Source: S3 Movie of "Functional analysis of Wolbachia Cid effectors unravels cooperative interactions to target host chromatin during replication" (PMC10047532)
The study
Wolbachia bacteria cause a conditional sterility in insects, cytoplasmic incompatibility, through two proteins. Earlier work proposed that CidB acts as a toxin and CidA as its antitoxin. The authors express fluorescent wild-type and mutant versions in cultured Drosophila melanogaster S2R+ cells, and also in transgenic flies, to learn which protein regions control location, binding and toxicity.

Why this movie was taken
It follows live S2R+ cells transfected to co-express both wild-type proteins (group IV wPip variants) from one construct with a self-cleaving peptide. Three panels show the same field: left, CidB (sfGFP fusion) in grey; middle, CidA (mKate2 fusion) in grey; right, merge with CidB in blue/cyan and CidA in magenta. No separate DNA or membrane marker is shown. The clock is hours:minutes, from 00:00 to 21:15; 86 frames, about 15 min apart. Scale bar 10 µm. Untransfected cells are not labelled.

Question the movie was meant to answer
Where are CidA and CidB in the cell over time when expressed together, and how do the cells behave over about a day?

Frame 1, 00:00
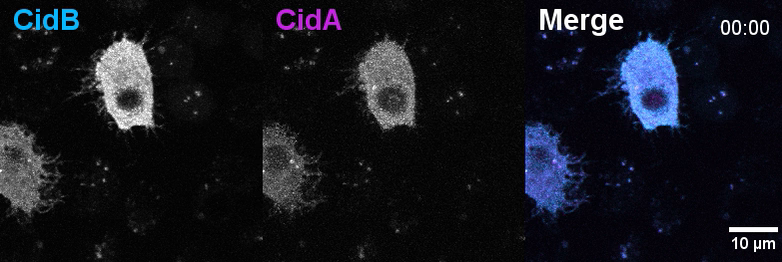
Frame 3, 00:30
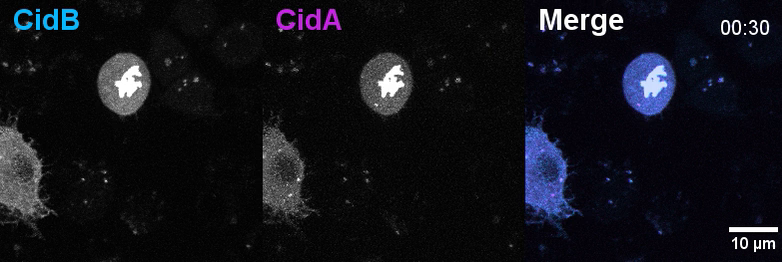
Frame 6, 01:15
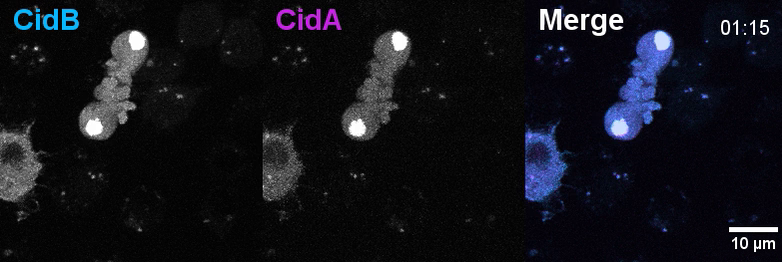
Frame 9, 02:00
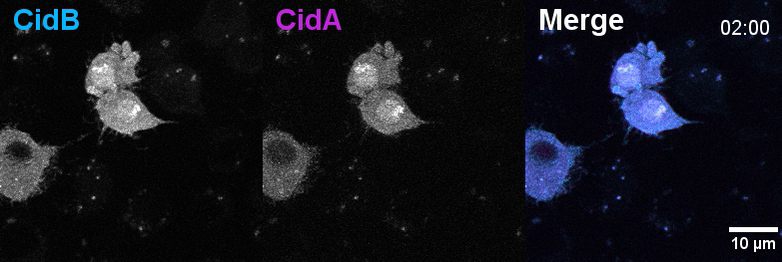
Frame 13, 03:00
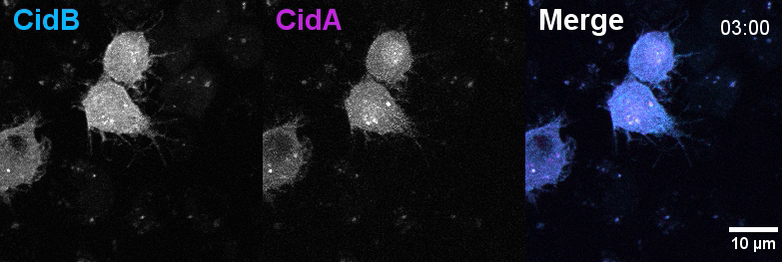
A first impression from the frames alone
Mother and daughter meet mitosis with different nuclei: strongly CidB-excluding without clear foci, versus partly CidB-filled with CidA foci. Seen: within half an hour of mitosis the mother's nucleus held about one seventh of cytoplasmic CidB and no obvious CidA foci. The daughter, at a similar point before its own mitosis, held about half and carried two distinct CidA foci. Stage alone therefore does not set the nuclear state. Inference: passing through a mitosis with Cid-coated chromosomes may leave a lasting imprint, namely residual nuclear CidB and CidA-marked structures. The mother may not have divided since expression began. Differences in expression, time since transfection, cell height or focal plane could produce the same contrast.

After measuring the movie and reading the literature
After dividing, nuclei keep some Wolbachia protein
In one tracked fly cell making two Wolbachia proteins, the nucleus kept part of both from one division until the next, unlike its mother's, and the source paper already shows this same cell and gives the same reading.

The decisive test, counting mitoses per cell since first expression, cannot be run here. What follows rests on 1 of 1 fully tracked lineage, with one daughter measured.

The contrast is real. In the two frames before the mother rounds up, nuclear CidB is 0.10-0.14 and CidA 0.39 of cytoplasm. Her daughter, in the last 75 minutes before its own mitosis, has CidB at 0.45-0.57 and CidA at 0.69-1.00, with visible CidA foci. A second tracker gives CidB 0.50-0.66. A faint spot in the mother is not excluded.

Between these points both proteins coat the chromosomes, the new nuclei are bright, and nuclear CidB falls from 0.87 to 0.56 over frames 46-80; CidA does not clearly fall. This fits material trapped at mitosis and leaving slowly, but retention, export and renewed import are not separated. A permanent imprint is not shown.

A second lineage is only suggestive. The left cell excludes CidB early (0.10-0.21, one reading 0.37), and cells at its place hold 0.56-0.79 after a division near frame 49. It leaves the field in between, and shows no dark nucleus in frames 19-41. A dim neighbour not seen to divide reads 0.11-0.37, so low expression does not by itself fill the nucleus, but plane changes the value considerably.

The source paper already reports the finding. Its text describes incomplete nuclear export after the first mitosis following transfection and cites this movie. Figure 2C shows this very cell, with an arrowhead on the residual focus at 19:15. The Methods restrict the interphase images of Figures 3-5 to the first interphase. All other figures and supplements were opened. S3 Fig cuts against foci needing a prior mitosis: a nucleus that excludes CidA and mutant CidB 1-737 still holds a small focus, though that cell's history is not given. The other movies lack co-expression.

Only a small point is left. The late foci are strongly enriched for CidA and weakly for CidB (1.04-1.27), yet CidB is above its rotated-mask mean in 7 of 7 late frames, so CidB is not absent. Whether some chromatin-held CidA lacks CidB would need a binding measurement, such as FRAP or FRET, with a DNA marker. The finding is correct as an observation, its cause is inferred, and it belongs to the paper.

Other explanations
Focal plane or cell height, about 6% as the main cause: the right neighbour, not seen to divide, reads 0.37, 0.12, 0.33, 0.31, 0.11, 0.28, which approaches the daughter's 0.45; against it, the daughter's nucleus is sharply outlined and stays at 0.45-0.59 in frames 74-80. Expression level or time since transfection, about 6%: the mother's cytoplasmic CidB is about 1.4 times the daughter's, but the dimmer left cell (88-97) and the still dimmer right neighbour also exclude CidB; time since transfection is not separable from division count in one lineage. Cell-cycle stage, about 2%: both were read just before mitosis. Renewed import after division instead of retention, about 6%: the nucleus starts bright and CidB falls, but flat CidA could mean a balance of import and export. Display gamma can change the ratios, not the ordering.

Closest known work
Nearest: PMC10047532 (source, opened): same cell, contrast and explanation; left as new are only the ratios and the CidB time trend. It also reports that some CidB deletion mutants stay cytoplasmic up to the first mitosis and then mostly remain nuclear. PMC13739227 (opened, passages only): co-expressed wPip type I Cifs are cytoplasmic in S2 cells; no before/after mitosis comparison in the passages read. PMC4038628 and PMC8139508 (abstract openings only): HPV enters the nucleus with mitotic chromatin after envelope breakdown; same principle, different agent. PMC2737149 (abstract opening only): mitotic exclusion from chromatin resets NFAT5 distribution. PMC10868858 (opened, search words had no match).

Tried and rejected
First segmentation failed, replaced and repeated with a second tracker, which gives somewhat higher CidB ratios. Expression level was tested with dimmer cells and not favoured. The late left cell (frames 80-84, CidB 0.37-0.59) was not counted: identity and history unknown. Focus colocalization was tested with rotated masks; the mother's two frames were mixed (0.65 against 0.84; 1.63 against 1.37). S1 and S2 movies cannot test the claim.

